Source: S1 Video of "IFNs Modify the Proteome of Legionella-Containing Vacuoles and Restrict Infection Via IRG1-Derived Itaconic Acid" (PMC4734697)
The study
The authors examine how mouse macrophages respond to L. pneumophila, a bacterium that lives inside a membrane-bound compartment (the Legionella-containing vacuole), and what type I and II interferons do in this response.

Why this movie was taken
It is part of the imaging of mitochondria and bacteria in infected cells. Wild-type mouse bone marrow-derived macrophages were stained with MitoTracker Orange about 2 h before infection (mitochondria, shown red) and infected with the L. pneumophila ΔflaA mutant, which lacks flagellin, expressing eGFP (bacteria, green). The vacuole membrane is not labelled. No interferon treatment is mentioned for this movie. Single panel, live confocal imaging (63× oil objective, 37°C, 5% CO2). Imaging starts about 2 h after infection; one frame per minute, 80 frames; the printed clock runs from 0 to 79 min from the start of imaging. No scale bar is visible and the scale is not stated.

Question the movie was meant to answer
How are mitochondria and intracellular bacteria positioned relative to each other in a living macrophage, and how does this behave over time?

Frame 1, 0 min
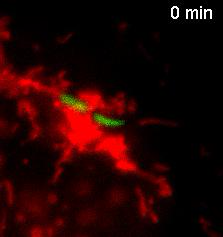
A mouse macrophage has taken up *Legionella*, and two GFP-expressing rods now lie almost end to end within its densest mitochondrial region. From other work, *Legionella* injects effectors through its Dot/Icm secretion system, keeps its vacuole from maturing into a lysosome and recruits ER-derived membrane; mitochondria are often found close to such vacuoles. Lacking flagellin, this strain escapes NAIP5/NLRC4 detection, which would otherwise restrict it and can kill the host cell quickly.

Mitochondria supply ATP, metabolites and reactive oxygen species, and motors carry them along microtubules, so the movie can test whether their proximity to bacteria lasts or is just chance crowding. MitoTracker was loaded before infection, so it mainly reports where mitochondria are, not their present potential.

At about 2 h after infection, mitochondria flank one rod on both sides, while the other borders the cluster with a narrow unstained gap, perhaps vacuole space. Partial signal overlap on the first rod probably reflects mitochondria above or below it, within optical blur. Thin tubules and short pieces extend outward, so the network is not wholly fragmented. The rods could be separate arrivals or division products; whether they share a vacuole cannot be seen.

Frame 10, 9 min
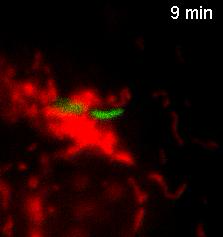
The bacteria and the dense mitochondrial cluster stay together while individual mitochondria around them keep moving, the first sign that this proximity outlasts chance encounters. Outlying tubules bend, shift and change place from minute to minute, probably through motor transport along microtubules, whereas the cluster keeps its position and only remodels its edges.

The cluster caps a rounded, mitochondria-poor area containing faint round spots, probably the nucleus with weakly stained nucleoli. It may therefore be the macrophage's ordinary mitochondrial crowd near the microtubule-organizing centre, where dynein could also have delivered the vacuoles; recruitment by *Legionella* is not yet shown.

The outer rod swings gradually to a new angle, mostly after 4 min, so its vacuole is held nearby but not rigidly. The inner rod's GFP fades from about 8 min, outer end first, while its neighbour stays bright; it is probably tilting out of focus beneath or above mitochondria rather than being lysed. Neither rod clearly lengthens or divides.

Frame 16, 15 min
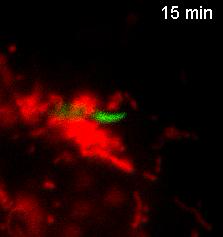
The two bacteria and their mitochondrial neighbours now behave as a stable group, extending the association to 15 min. The rods keep their end-to-end spacing and drift slightly with the cluster, and the outer rod's earlier swing has largely stopped. Shared confinement in the crowded perinuclear cytoplasm or tethering of both to the cytoskeleton could explain this; direct vacuole-mitochondrion contacts are not needed.

The cluster itself is still remodelling. Its arm over the nuclear border fades after about 12 min, while the opposite arm persists as a tapered extension along the nucleus. The faint spots keep their pattern, supporting the nuclear reading.

Outlying mitochondria remain far more mobile. One curved tubule straightens by 11 min, probably pulled along a microtubule, with a short piece now separate at its near end; that could be fission or a stretch leaving focus.

The inner rod stays dim yet rod-shaped, with no steady loss of GFP until a slight further dimming at 15 min, which favours displacement from focus over lysis.

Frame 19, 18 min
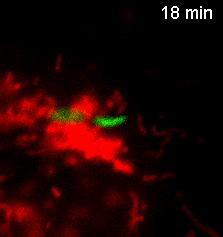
The inner bacterium stays intact beside its mitochondria. Its GFP, which had been dimming, settles by 17–18 min into a more compact, better-defined rod. Lysis should not produce that, so the recovery strengthens the view that the rod is moving in depth, with mitochondrial signal still overlapping it.

The two rods begin to part. From 15 to 18 min the gap between their facing ends, steady until now, widens by about half as the inner rod slides back along the cluster while the outer one moves outward. Both also shift slightly toward the nucleus. They are therefore not rigidly joined: they probably sit in separate vacuoles, or in one that can stretch. Neither clearly grows or divides.

The dense cluster gains mitochondria on the nuclear side of the inner rod, where its flank fills in from 16 to 18 min. Inward transport or mitochondria rising into focus could explain this; because it restores an area that had thinned, it looks more like turnover than new recruitment.

Peripheral mitochondria reorganise faster. A long, thin tubule links outlying pieces at 17 min, then is bent and shorter at 18 min, through motor-driven extension and retraction, fusion followed by fission, or movement through focus.

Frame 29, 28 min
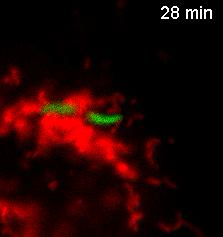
The two *Legionella* appear to be growing at about 2.5 h of infection, though neither divides. In sharp views both rods are now roughly a tenth longer than at the start. The change is small enough that tilt or focus could add to it, but both rods show it. Elongation before a first division is expected of a bacterium that has passed its early adaptation; from other work, in human macrophages replication has not yet started at 5 h (PMC8718111).

The bacteria and surrounding mitochondria still travel broadly as one group. Mostly after 23 min, the rods reverse their earlier drift and shift away from the nucleus, the inner one further, so the gap between them widens slightly again. The presumed nucleoli show little net displacement, so the cytoplasm around the vacuoles is moving, probably by opposing microtubule motors or actomyosin flow. The inner rod ends narrower and sharper, further evidence that it is intact and changing depth.

Mitochondria stay packed along its nuclear flank, but the arm along the nucleus becomes thinner and gapped. Redistribution within the crowd explains this better than steady accumulation at the vacuole.

Peripheral tubules keep changing shape: one curls into an arc, and a short piece that appeared by 23 min seems joined to a longer tubule by 28 min, through fusion or overlap.

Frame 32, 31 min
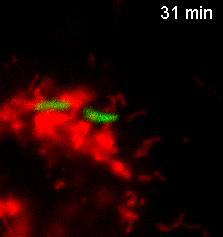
The two *Legionella* and the mitochondria around them keep their association, but the mitochondrial mass is loosening. By 30–31 min its nuclear side is split into clumps with dimmer gaps between them, one still pressed against the inner rod. Local sliding of mitochondria, or some leaving focus, would explain this better than new recruitment to the vacuole.

Both rods shift gradually, and this time the presumed nucleoli and nearby mitochondria shift with them, so most of this movement is the whole cell, or the stage, moving rather than transport of the vacuoles. The outer rod also turns slightly, its inner end lifting and overlapping weak mitochondrial signal at 31 min. Its vacuole therefore still allows some rotation. Neither rod divides or loses GFP.

Peripheral mitochondria remain the faster population: a curved one briefly looks hooked or branched at 30 min, then lies as an oblique tubule, probably pulled by motors. Thin tubules also lengthen outward beside the inner rod, so the network stays dynamic rather than collapsing.

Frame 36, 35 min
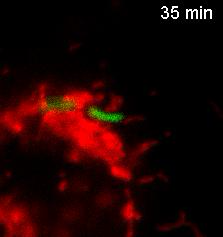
The mitochondrial crowd closes up again within four minutes, so the loosening at 31 min was temporary rather than the start of fragmentation. Its clumps merge from 33 min into a nearly continuous band, while the compact patch against the inner rod shrinks and spreads. Mitochondria are probably sliding within the crowd or changing depth, which again argues against steady accumulation at this vacuole.

Both *Legionella* keep their spacing and neighbours. The inner one turns dim and diffuse by 35 min, probably moving out of focus again, although one frame cannot exclude real GFP loss. A bright GFP object seen only at 34 min, well away from the mitochondria, is probably an unattached bacterium drifting through the medium.

At the periphery, a tubule extends until 33–34 min and meets a small mitochondrion, then shortens by 35 min, leaving it separate. This could be a brief contact, fusion followed by fission, or simple overlap. Another curled mitochondrion straightens beside the nucleus.

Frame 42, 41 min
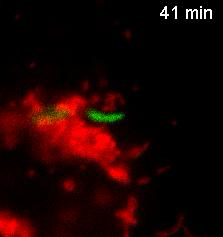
The two *Legionella* part further, and partly independently. From 35 to 41 min the inner rod drifts gradually toward the nucleus and away from its neighbour, tilting as it goes, while the outer rod stays nearly in place and levels out. The presumed nucleoli barely shift, so this is not just whole-cell drift. The gap between their facing ends is now about twice its starting width, which favours separate vacuoles, or one flexible compartment. The outer rod is also about a fifth longer than at the start, so it is probably still growing; neither bacterium divides.

The inner rod's mitochondria shift with it, including the patch on its side away from the nucleus, so the local cytoplasm probably flows as a unit or the vacuole is loosely coupled to it. The inner rod sharpens at 36 min, then stays dim and mixed with mitochondrial signal but rod-shaped, which still favours depth over lysis.

The mitochondrial arm beyond the inner rod becomes diffuse by 40–41 min, probably leaving focus. The tubule at the outer rod's tip slides to its nuclear side, fades, and is gone by 40 min, while more short, round mitochondria appear on its other side; fission or tubules turning end-on could explain them.

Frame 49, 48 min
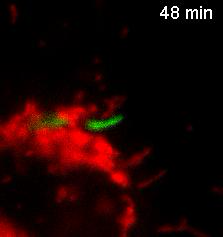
The inner *Legionella* remains embedded among mitochondria, while the outer one is losing its mitochondrial surroundings: dense mitochondria now occupy only about half as much of its immediate border as in the first ten minutes. The association is therefore uneven, and is weakening for one of the two.

Their separation stops widening. Both rods and nearby mitochondria shift gradually in the nuclear direction, but the faint nuclear spots move too, so much of this is whole-cell or stage drift. The outer rod also pivots, mainly from 44 min: its inner end swings toward the nucleus while its outer tip stays nearly in place, so its vacuole is still loosely held. The inner rod remains dim, its inner half weakest, consistent with a tilt in depth. Neither divides.

The mitochondrial arm beyond the inner rod sharpens again by 46–48 min and its nuclear flank fills in, supporting the idea that the arm had left focus, though inward transport may contribute.

Peripherally, two short mitochondria form one continuous tubule by 43 min that persists to 48 min, favouring fusion, or a hidden middle segment entering focus. A curled mitochondrion beside the outer rod opens into an oblique, branched tubule.

The brightest nuclear spot becomes irregular and two-lobed, so it may be a mitochondrion above or below the nucleus rather than a nucleolus.

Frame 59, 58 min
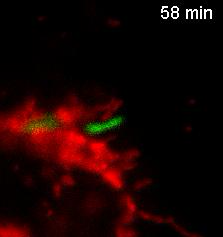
The two *Legionella* separate markedly at about 3 h of infection: the gap between their facing ends widens by about half in ten minutes, to roughly a rod length. The inner rod shifts along the cluster with the nearby mitochondria and the diffuse nuclear spot, while the outer rod stays almost in place, which favours separate anchoring, probably in separate vacuoles. The inner rod is blurred at 50–51 min, a sharp, tilted, full-length rod at 53–56 min, then dim again at 58 min. Such recovery fits movement in depth, not lysis. In its sharp frames it is about 30% longer than at the start, and the outer rod about a quarter longer, so both are probably growing. Neither divides. A GFP object at the edge of the view at 55 min only is probably an unattached bacterium.

The cluster's outer edge becomes more ragged by 58 min, with short mitochondria projecting from it, so the crowd is being rearranged rather than building up around the vacuoles.

Peripherally, a straight tubule curls into a hook by 53 min, then leaves a short piece. Between 56 and 58 min, a long tubule appears to meet the arm beside the nucleus, through rapid extension, fusion or overlap.

The lobed nuclear spot repeatedly splits and changes shape, so it is probably mitochondria above or below the nucleus; only the diffuse nuclear signal remains plausibly nucleolar.

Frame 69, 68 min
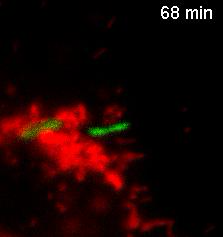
The two *Legionella* have lengthened, and both now show a dim middle, at just past 3 h of infection. By 63–68 min each rod is roughly 35–40% longer than at the start. From 63 min the outer rod's GFP dips near its midpoint in every frame, and the sharp inner rod shows a shallower dip. Growth toward a first division is the likely reading, with early septation or a GFP-poor centre; the dips become clear just as focus improves, and a mitochondrion overlaps the inner rod. No daughter cells separate.

The cluster first looks dim and diffuse, then becomes sharply defined between 62 and 63 min, as the inner rod regains a clearer outline. Such an abrupt, joint recovery points to a change in depth or focus, not recruitment, biogenesis or higher potential.

Mitochondria also rearrange locally. One beside the inner rod's end curls into an arc by 63 min that later thickens. The outer rod has few dense mitochondria left beside it and keeps its unstained border, while the inner rod stays surrounded.

The arm's link to the peripheral tubule opens at about 61–62 min, closes again by 65–66 min and thins once more at 68 min. Repeated parting and rejoining suggests touching tubules or loss of focus more than one lasting fusion or fission. That tubule also shortens and bends, probably pulled by motors.

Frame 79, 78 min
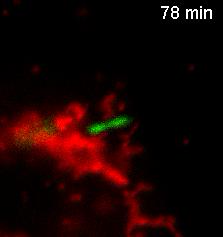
The two *Legionella* differ in their relation to mitochondria up to about 3.3 h after infection: the inner rod lies within the crowd, while the outer is at its edge, with few dense mitochondria left beside it. For the inner bacterium the proximity is durable; for the outer it has thinned. Neither pattern shows active recruitment.

The outer rod keeps its dim, slightly narrowed midpoint throughout and reaches about 40% more than its starting length. That persistence supports growth toward septation, although no division is seen. The inner rod's GFP becomes diffuse, most clearly by 78 min, as nearby mitochondria also blur. Depth change remains likelier than lysis, because its signal spreads over a wider area and it has recovered from such dimming before.

Between the bacteria, the curled mitochondrion forms a ring at 74–77 min, probably a tubule folding or fusing end to end. Ring mitochondria can accompany stress in other cells, but one is not evidence of general damage. The cluster's middle thins while its nuclear arm narrows into a tapered extension. At the periphery, short pieces join into a branched, extended tubule, through fusion or overlap, and the tubule linked to the arm beside the nucleus stays connected from about 72 min, so the network remains dynamic.

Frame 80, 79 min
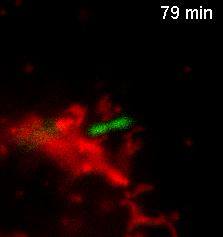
The system changes little in this last minute: at about 3.3 h of infection, one *Legionella* still lies within the mitochondrial crowd and the other at its edge. The outer rod keeps its mid-length waist between two lobes of GFP, essentially as in the preceding minutes, so early septation remains plausible. It also looks slightly broader, so a small focus change could contribute, and no daughter cells separate. The inner rod's GFP dims a little further and stays diffuse but does not vanish, so lysis remains unproven.

The curled mitochondrion between the bacteria looks more like a folded hook than a closed ring, which weakens the idea of end-to-end fusion. The cluster's thin middle partly fills with weak signal, and peripheral tubules keep bending and branching.

Over the whole movie, then, the inner bacterium stays surrounded while individual mitochondria turn over, and the outer one gradually loses dense mitochondria from its border. That shows lasting proximity for one bacterium, but does not separate specific tethering from shared perinuclear crowding; the unequal outcome in one cell argues against a strong, uniform attraction of mitochondria to every vacuole.

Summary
The macrophage holds two *Legionella* in its crowded juxtanuclear cytoplasm, where individual mitochondria keep moving while the crowd persists. At 0 min (about 2 h after infection) mitochondria flank the inner rod on both sides, while the outer rod lies at the cluster's edge beside an unstained gap. The inner rod stays surrounded to 79 min; the outer gradually loses dense mitochondria from its border. The cluster loosens and closes again (31–35 min), blurs and sharpens with focus (62–63 min), and later thins, partly perhaps because MitoTracker signal falls by about a third. Peripheral tubules bend, extend and make brief or lasting junctions, probably by motor transport with some fusion and fission, though overlap can mimic both.

The rods part in steps from 15 min (clearly at 15–18, 35–41 and 48–58 min). The gap between them grows from about a third of a rod length to more than one starting rod length, which suggests separate vacuoles. Both rods lengthen steadily by about 40%, and the outer one has a persistent waist from 63 min; no daughter cells separate. The inner rod's GFP dims and recovers repeatedly, fitting movement in depth; its final diffuse state is unresolved.

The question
The movie answers this partly. In this one cell, mitochondria closely surround the inner bacterium for the full 79 min. The outer starts at the crowd's edge with dense mitochondria along roughly 35–40% of its border and ends with about 15%. Proximity is thus unequal and dynamic: mitochondria rearrange, and the rods shift, pivot and separate. The association already exists at 0 min, so its formation is not seen. Without a vacuole marker, depth information or uninfected cells, the movie cannot separate membrane contact or active recruitment from shared perinuclear crowding, or show any effect on mitochondrial function. In a quantitative study in Drosophila cells, mitochondria were not strongly recruited to the *Legionella* vacuole (PMC3640039), so crowding is a serious alternative.

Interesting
1. Both *Legionella* appear to grow: in sharp frames each gains roughly 40% in length by 63–79 min at a steady rate that would double it in about 2–2.5 h, and the outer gains a waist. Elongation is thus under way by about 2.5–3 h of infection, before any division. Confidence is moderate to high for lengthening, since both rods show it and the outer stays sharp with little change in width; moderate to low for septation, since focus changes at 63 min. Z-stacks with a membrane or FtsZ label, continued until division, would test it.

2. The two bacteria separate while the inner one keeps its mitochondria and the outer loses them (15–79 min). The vacuoles may be separate and coupled differently to mitochondria or cytoskeleton. Confidence is fairly high for the separation and unequal surroundings, low for tethering. Vacuole and microtubule labels, nocodazole, and a Dot/Icm mutant as comparison would test it.

3. The mitochondria keep long, branched peripheral tubules to 79 min, so the network is not wholly fragmented more than 3 h after infection. In human macrophages, Dot/Icm effectors such as MitF fragment it by 5 h (PMC8718111), so the movie may simply end too early. Confidence is fairly high for the visible tubules, low for what it means. Quantifying mitochondrial length over time in many infected, uninfected and Dot/Icm-mutant-infected cells would test it.

